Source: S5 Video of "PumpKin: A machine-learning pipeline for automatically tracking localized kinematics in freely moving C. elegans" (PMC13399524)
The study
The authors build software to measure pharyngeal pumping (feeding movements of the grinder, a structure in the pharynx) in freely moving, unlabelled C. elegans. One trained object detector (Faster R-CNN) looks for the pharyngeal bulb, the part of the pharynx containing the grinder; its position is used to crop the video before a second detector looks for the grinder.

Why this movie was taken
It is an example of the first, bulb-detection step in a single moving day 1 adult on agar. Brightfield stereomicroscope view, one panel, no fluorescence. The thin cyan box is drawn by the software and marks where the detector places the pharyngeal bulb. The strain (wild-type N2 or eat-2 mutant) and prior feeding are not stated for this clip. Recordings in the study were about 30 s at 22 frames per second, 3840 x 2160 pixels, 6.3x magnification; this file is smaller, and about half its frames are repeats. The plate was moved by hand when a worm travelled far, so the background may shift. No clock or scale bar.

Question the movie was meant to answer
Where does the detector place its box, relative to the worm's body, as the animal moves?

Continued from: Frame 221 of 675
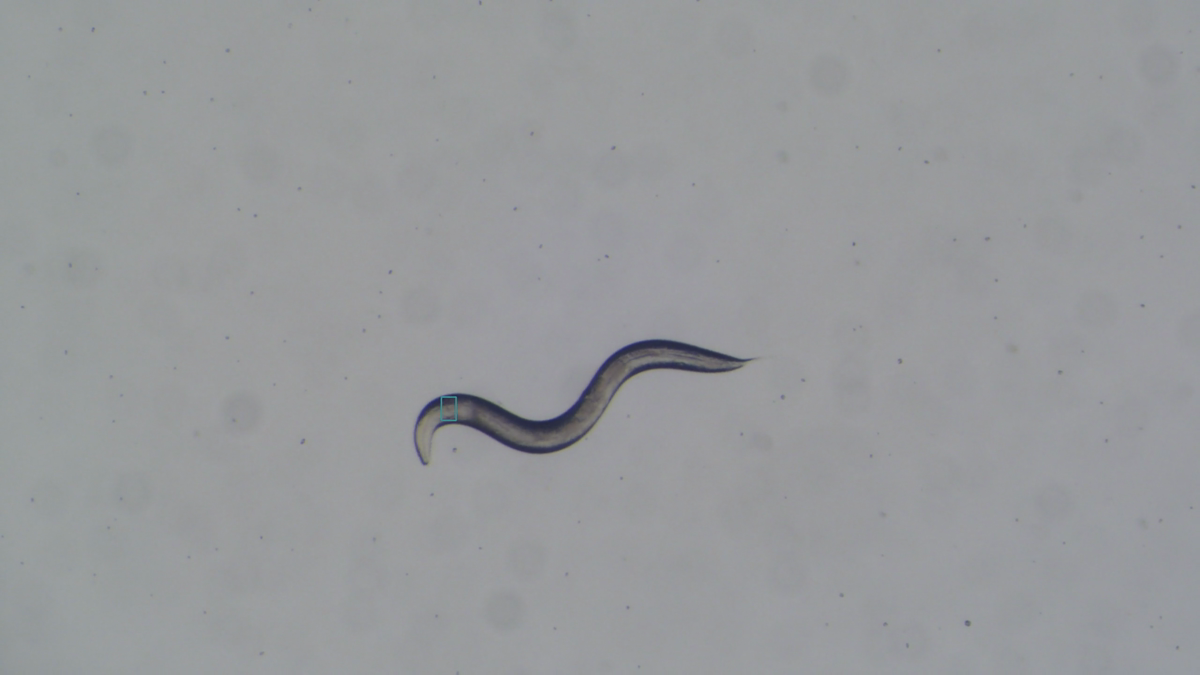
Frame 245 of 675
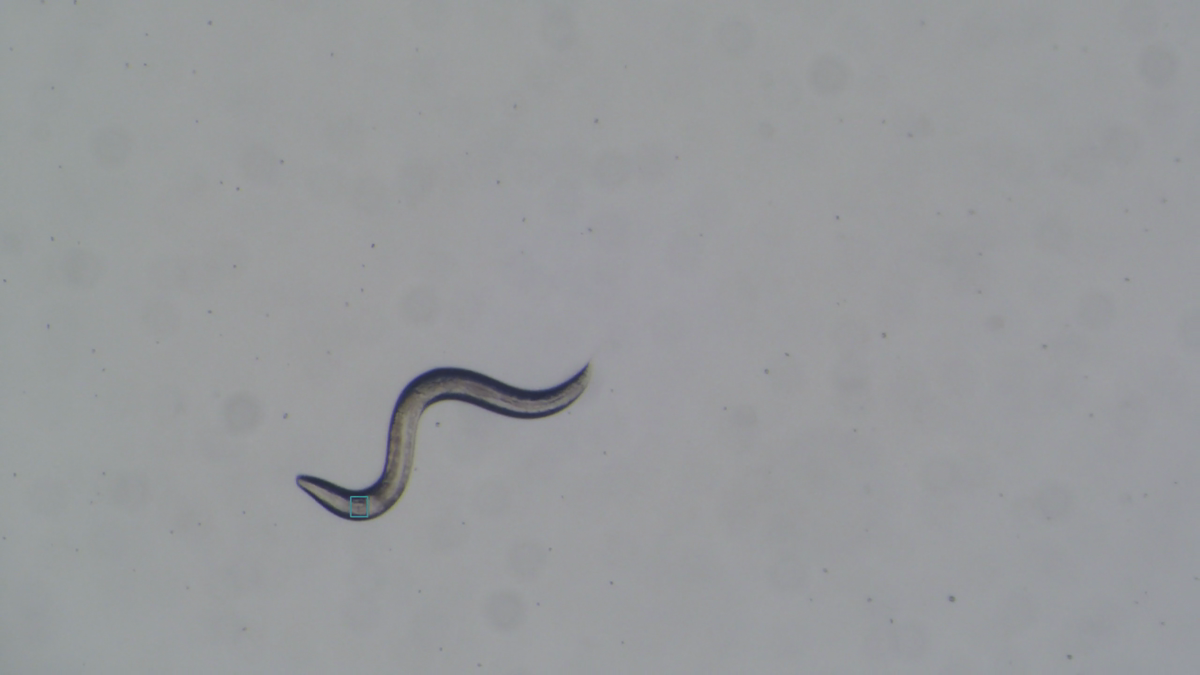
The worm keeps crawling forward, but its head adds a small extra movement before completing the next half-swing. The nose opens out of the old bend, curls briefly back to the same side, then straightens and swings strongly the other way. The bulb keeps advancing throughout, so this is a nose cast during forward crawling, not the start of a reversal. In other work, RMD and SMD head motor neurons help drive casts that can ride on the slower body wave, and something similar probably happens here.

The new bend passes back around the bulb, leaving the head turned by more than a right angle from the neck. Allowing for the plate shift, the two older bends barely move on the agar as nearly two-fifths of the body length slides through them, and the rearmost bend runs out at the tail. This renewed grip makes reshaping a likelier cause of the earlier bend drift than a general loss of traction.

The box follows the bulb through both movements; pumping remains unreadable.

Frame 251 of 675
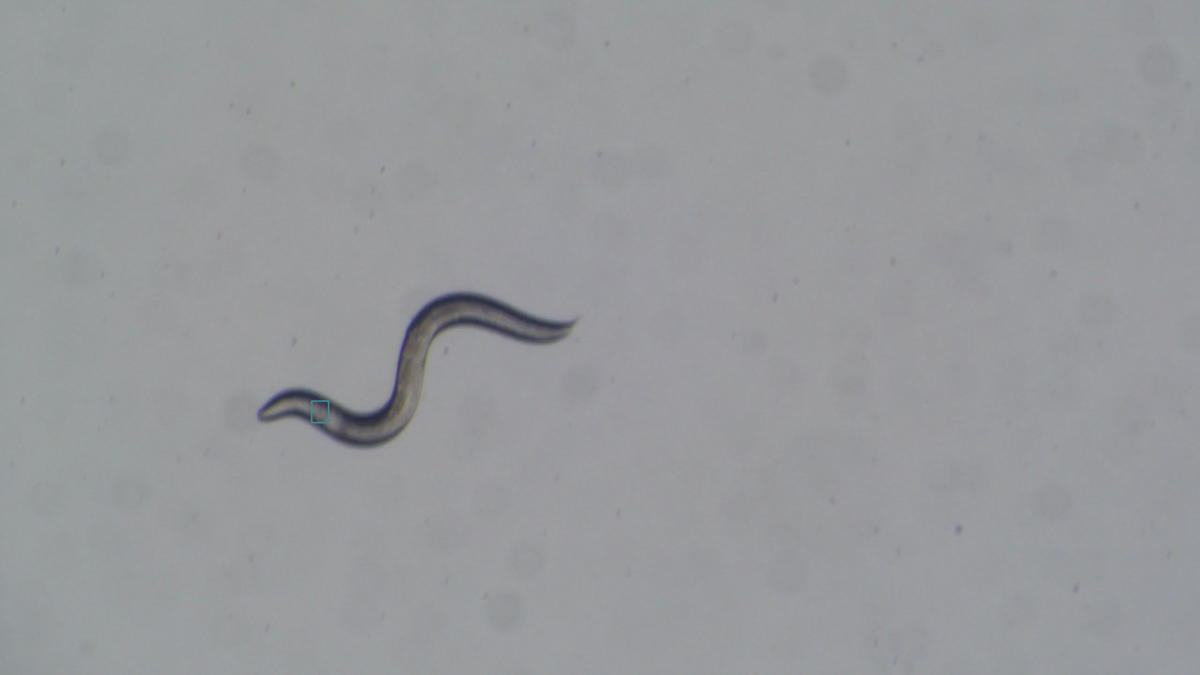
The worm begins the next half head swing while crawling forward. The nose first tilts a little further into the existing neck bend, then reverses and curls to the opposite side. The bulb has left the old bend and lies on the short straight stretch between it and the new bend at the front of the pharynx. Allowing for the plate shift, the neck and mid-body bends stay almost fixed on the agar, while the bulb and tail advance by roughly a tenth of body length and the rear bend nearly runs out at the tail.

In other work, the undulation resembles a relaxation oscillator: stretch feedback switches bending muscle from one side to the other once curvature reaches a threshold. Bending further before reversing fits this, but one swing is weak evidence, and repeated frames prevent timing the switch.

The box follows the bulb through the reversal. The probable grinder spot fades as the plate's movement blurs the worm, so its loss says nothing about pumping.

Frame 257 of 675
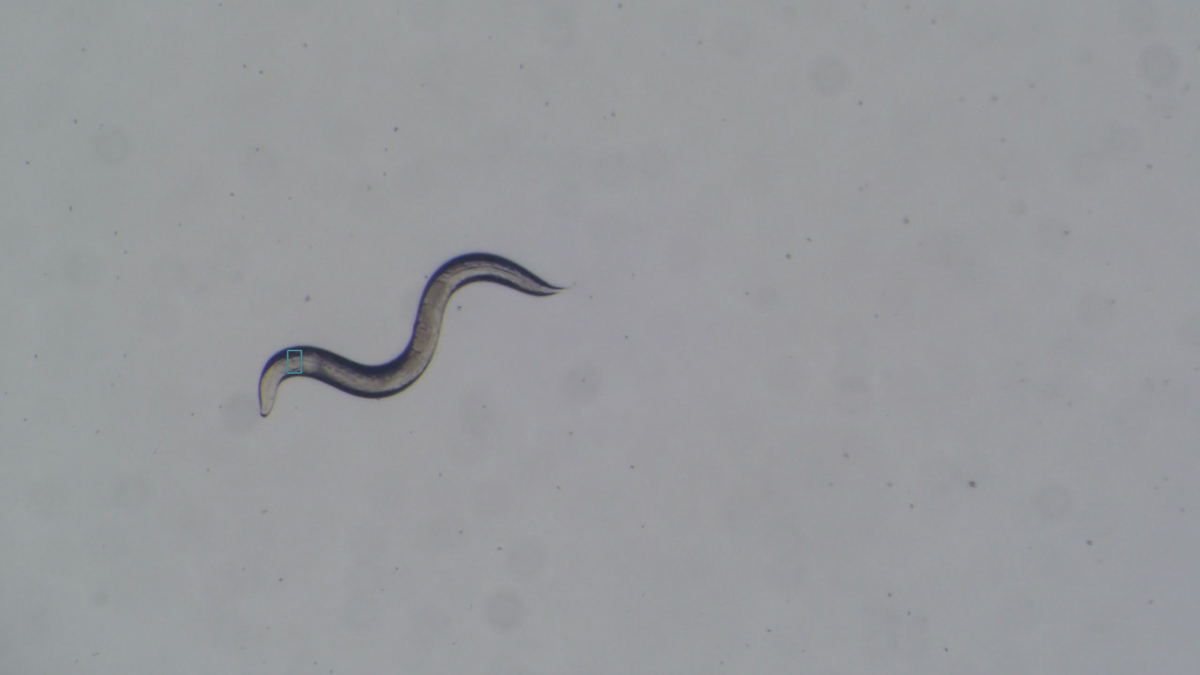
The worm carries the new half head swing through while crawling forward. The bend that began at the front of the pharynx deepens and spreads backward until it reaches the bulb. The nose sweeps sideways more than it moves ahead, leaving the head roughly at a right angle to the neck. Contraction has probably strengthened in head muscles on the inside of this bend, with the neighbouring neck muscles now being recruited on the same side.

Allowing for the plate shift, bulb and tail advance by about 7–9% of body length while the two older bends move little on the agar, so grip remains good. The bend behind the bulb opens slightly as the body slides through it, probably because curvature relaxes as it passes backward.

The box follows the bulb but suddenly becomes narrower with little change in bulb orientation, supporting detector variation. The probable grinder spot returns once the image sharpens, confirming that motion blur hid it; pumping remains unreadable.

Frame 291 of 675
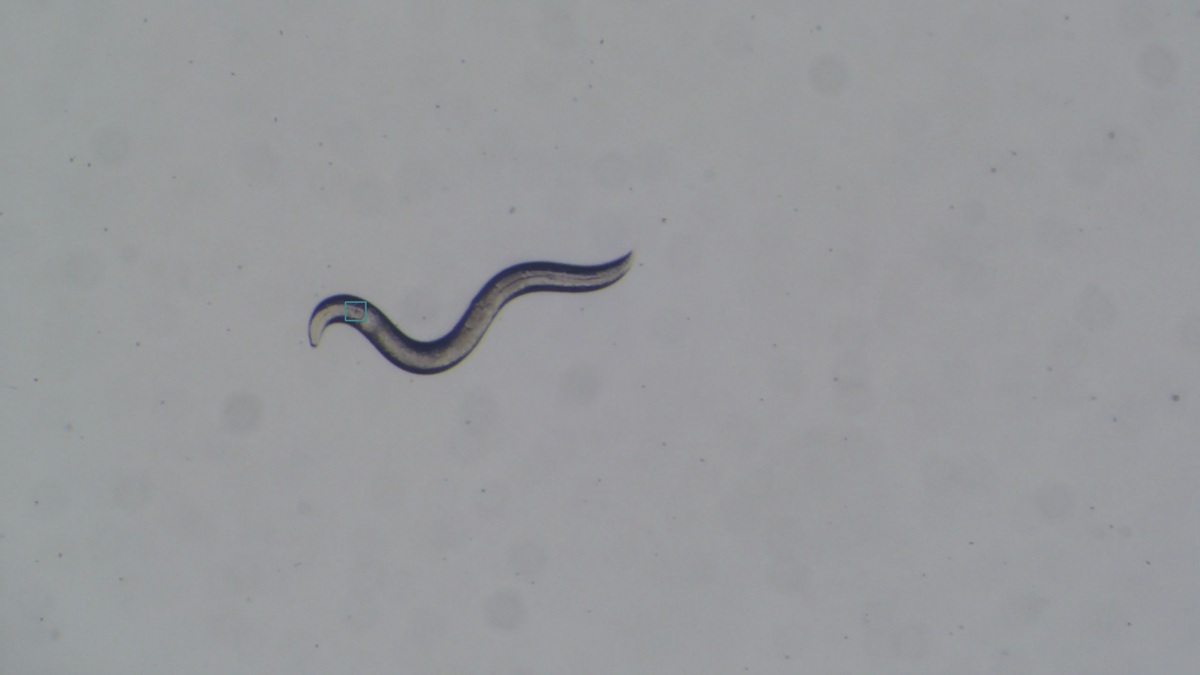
The worm completes a full head-swing cycle while crawling forward and returns to nearly the starting phase: the nose straightens from the old bend, curls to the opposite side, then swings back into a hook with the bulb at its rear. The cycle takes about 34 frames, matching the earlier half-swings of about 17, so the steady rhythm has resumed without an obvious extra cast or reversal.

The body slides forward along its track by nearly half its length, while the older bends drift on the agar by less than a tenth of body length. The bend that held the bulb now lies behind mid-body and is much shallower, supporting my suggestion that curvature relaxes as it passes backward. In other work, bending amplitude commonly falls from head to tail. The two opposite swings largely cancel, so the tail-to-bulb axis barely rotates.

The box drops out for a moment at the start, as the bulb rounds the bend in plain view, then recovers and holds the bulb for the rest of the cycle. Pumping remains unreadable.

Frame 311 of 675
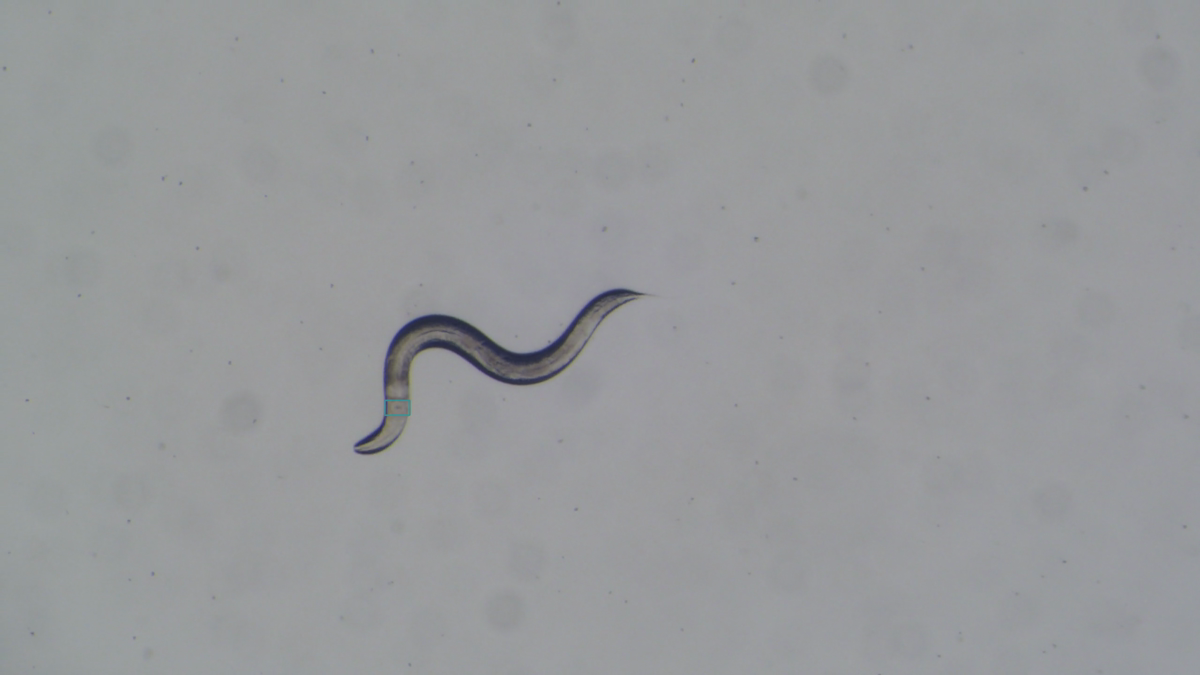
The worm keeps crawling forward, passing its last head bend tailward and starting the opposite half-swing. The hook at the front opens from the nose back as the bulb slides out of it. Once nearly straight, the nose curls briefly back to the old side, a small cast, before the head straightens again at more than a right angle to the neck. Only near the end does the nose curl quickly to the other side. Muscle on the old inside of the head has therefore probably relaxed well before the opposite side contracts strongly. Because the head is straight just before it switches, this swing adds no support for the threshold idea I raised earlier (PMC8560089).

Allowing for the plate shift, the former head bend, now in the neck, and the mid-body bend barely move on the agar as a little over a fifth of the body length slides through them. The rear bend nears the tail.

The box drops out twice while the bulb is rounding the bend, then holds it just ahead of the dark intestine, flattening at the end without the bulb turning. Pumping remains unreadable.

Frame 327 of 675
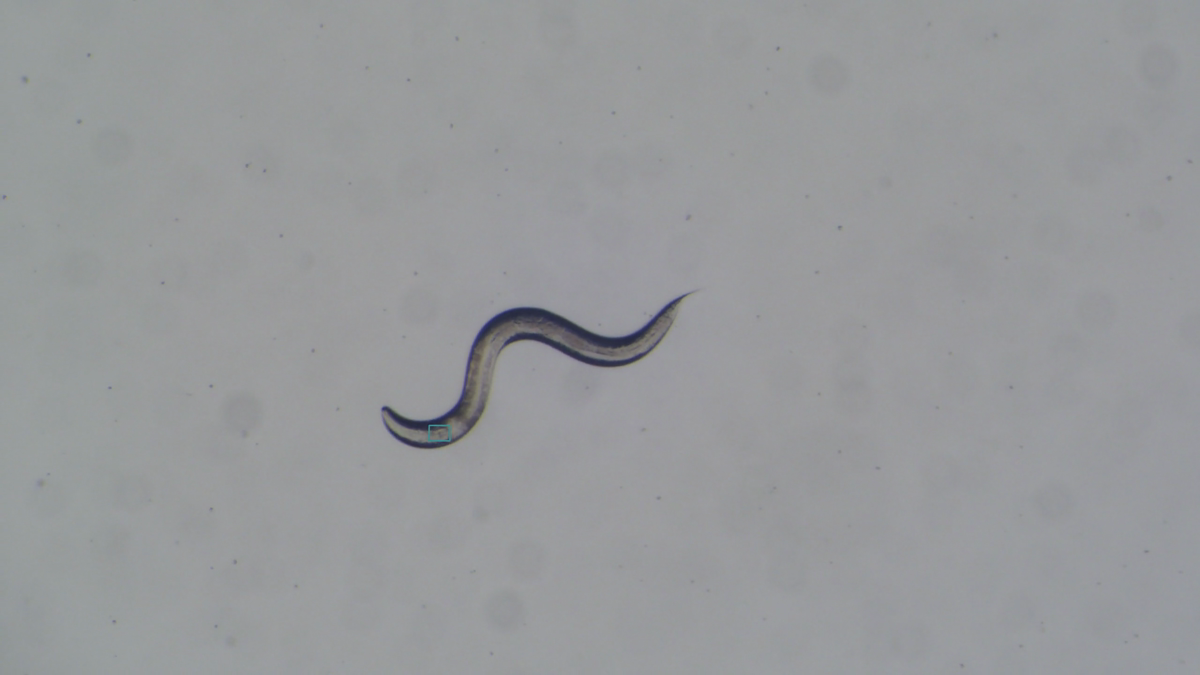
The worm crawls forward with its nose casting repeatedly on one side of the new bend, and its advance then stalls. The curl I noted at the end of the last interval was only a first flick: the nose opens out, curls more deeply, straightens again until the head is almost in line with the bulb, then curls back to the same side. It never swings clearly to the opposite side. The two openings come about 10 frames apart, much faster than the roughly 34-frame head-swing cycle. This strengthens the earlier idea of RMD/SMD-driven casts riding on a slower body wave, although those neurons are not visible here.

Allowing for the plate shift, both older bends stay nearly fixed on the agar as the body advances by roughly a tenth of its length. The second, larger opening coincides with a stop: the body halts, slips back by about 1%, and moves on as the nose curls again. The forward drive probably falters here, just short of a reversal, although straightening the head could also have cost the worm its grip at the front.

The box follows the bulb through the casts apart from one brief dropout; pumping remains unreadable.

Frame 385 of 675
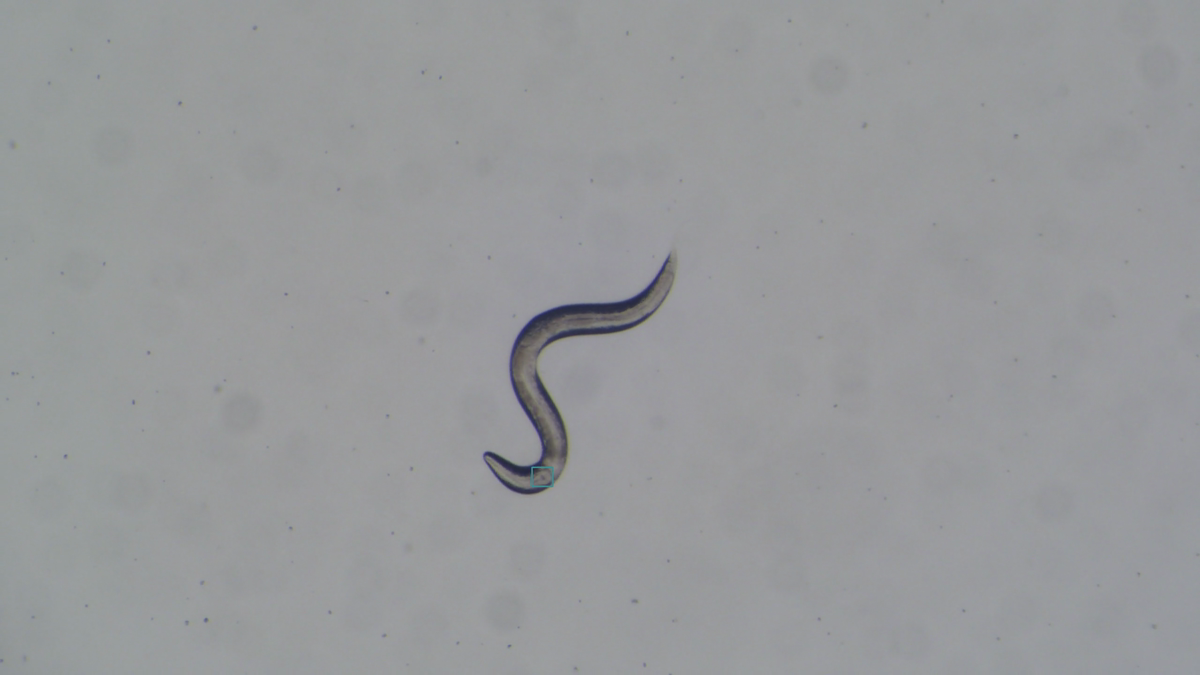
The worm ends its nose casting, swings its head fully to the other side, then backs up briefly before crawling forward again. The new bend passes around the bulb and deepens into a sharp neck bend, and the nose starts the opposite swing. Allowing for the plate shift, the body then slides back by roughly 9% of its length. The thin tail tip hooks as it leads, as in the earlier reversal. Forward crawling soon carries the bulb around the new head bend.

AVA-driven backing probably interrupted the forward circuit only briefly. The nose stays tightly curled as the worm backs up, so this episode weakens my suggestion of tyramine-linked head suppression, at least for short retreats.

The head is back near its starting phase, but the tail-to-bulb axis has rotated about 30 degrees: the deep bend was not fully cancelled and has redirected the track. The box follows the bulb through both direction changes; pumping remains unreadable.

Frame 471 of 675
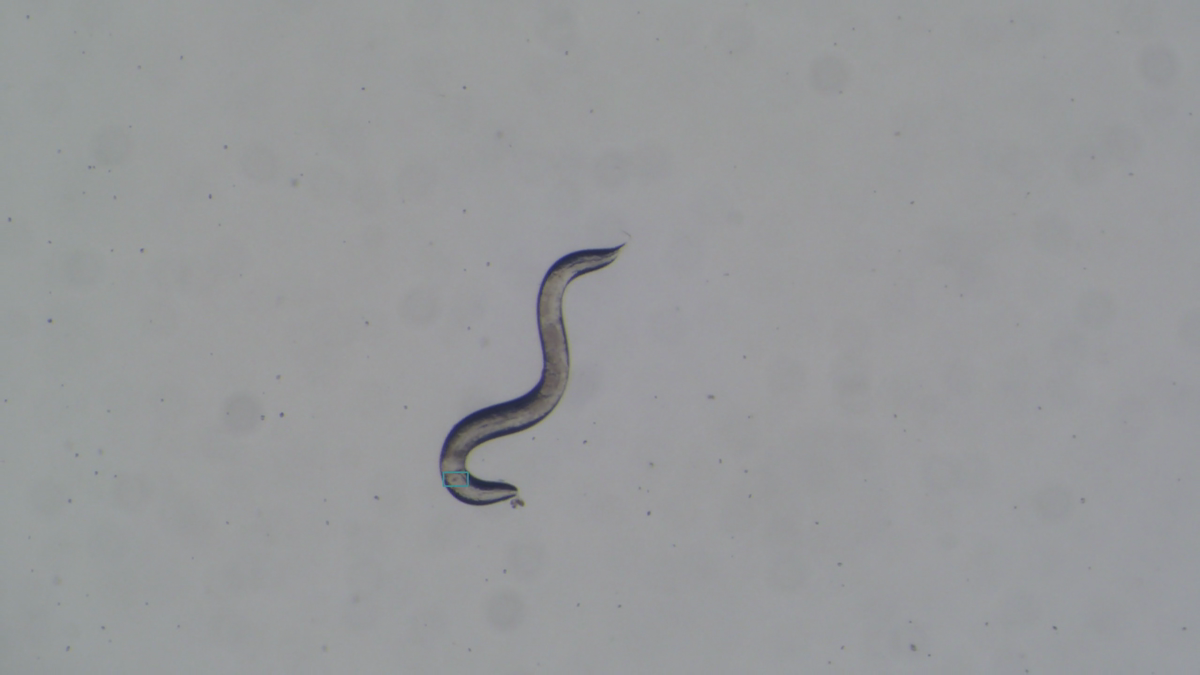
The worm crawls forward through about one and a half head-swing cycles, backs up briefly, then goes forward again and only now brings its nose against a small clump on the agar. The head first returns to the same phase after roughly 43 frames instead of 34, partly because the worm stalled for a few frames near the start. Outside such pauses it advances by about 12–16% of body length every 14 frames.

The nose had come within about 4% of body length of the clump and then swung away. The retreat starts with the nose farther off, and bulb and tail slide back by about 9–10% through nearly stationary bends. Touch therefore cannot explain this retreat. In other work, ASH neurons trigger backing on nose touch (PMC2729924), so here the AVA circuit was probably engaged spontaneously, or by something sensed without contact.

The head is nearly straight while the body slides back and curls by more than a right angle only as the retreat ends. This fits tyramine-linked head suppression, or passive pulling, better than the last short retreat did.

The box follows the bulb throughout. Pumping remains unreadable.

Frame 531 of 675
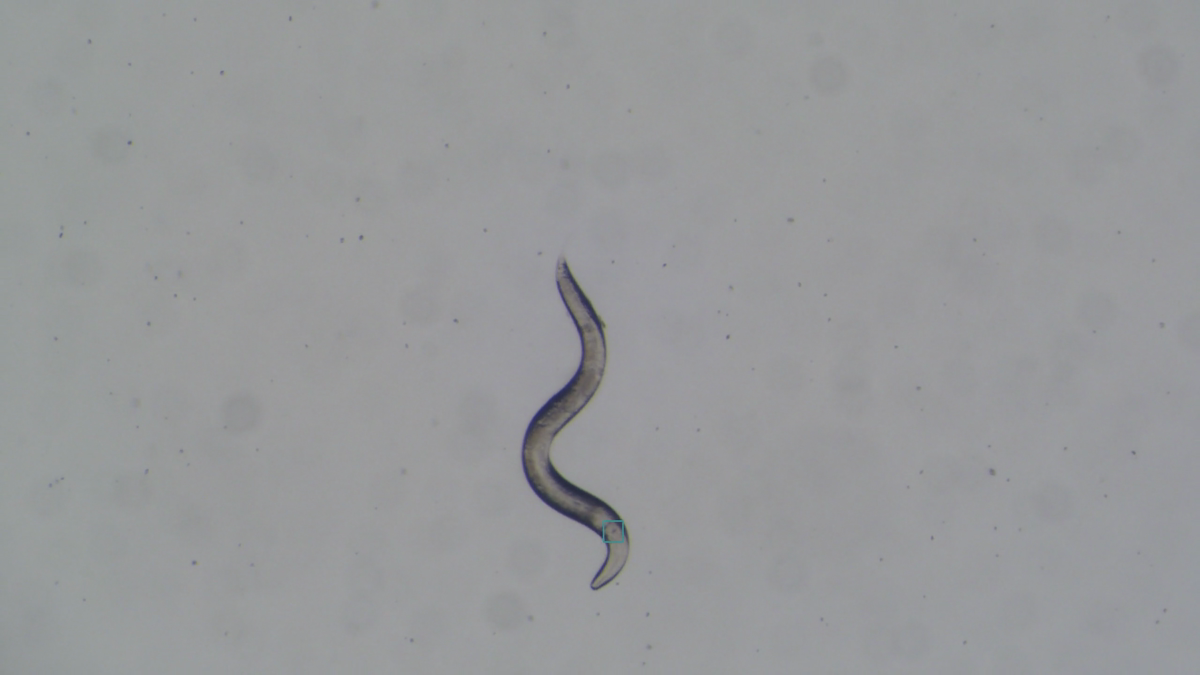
The worm crawls forward without a visible reversal, sliding its nose and then most of its body past the clump it has just touched. The clump appears as a small bump against the outer edge of the body. It holds its place relative to the agar-fixed bend, while its position along the worm shifts from the nose to about a third of the way back, then to nearly four-fifths. Roughly three-quarters of a body length has therefore passed it with little slip, at a pace similar to or slightly above the last run.

Neither the nose contact nor the flank sliding by brings on a retreat, and heading changes only about 20 degrees between similar head phases. The worm therefore shows no avoidance of the clump. This contact was probably too gentle or glancing to engage backing through nose-touch neurons such as ASH, and the flank uses different touch neurons.

The head swings to one side, the other and back in about 40 frames, supporting a slower rhythm than the earlier 34. Forward B-type neurons are probably in control.

The box follows the bulb throughout; pumping remains unreadable.

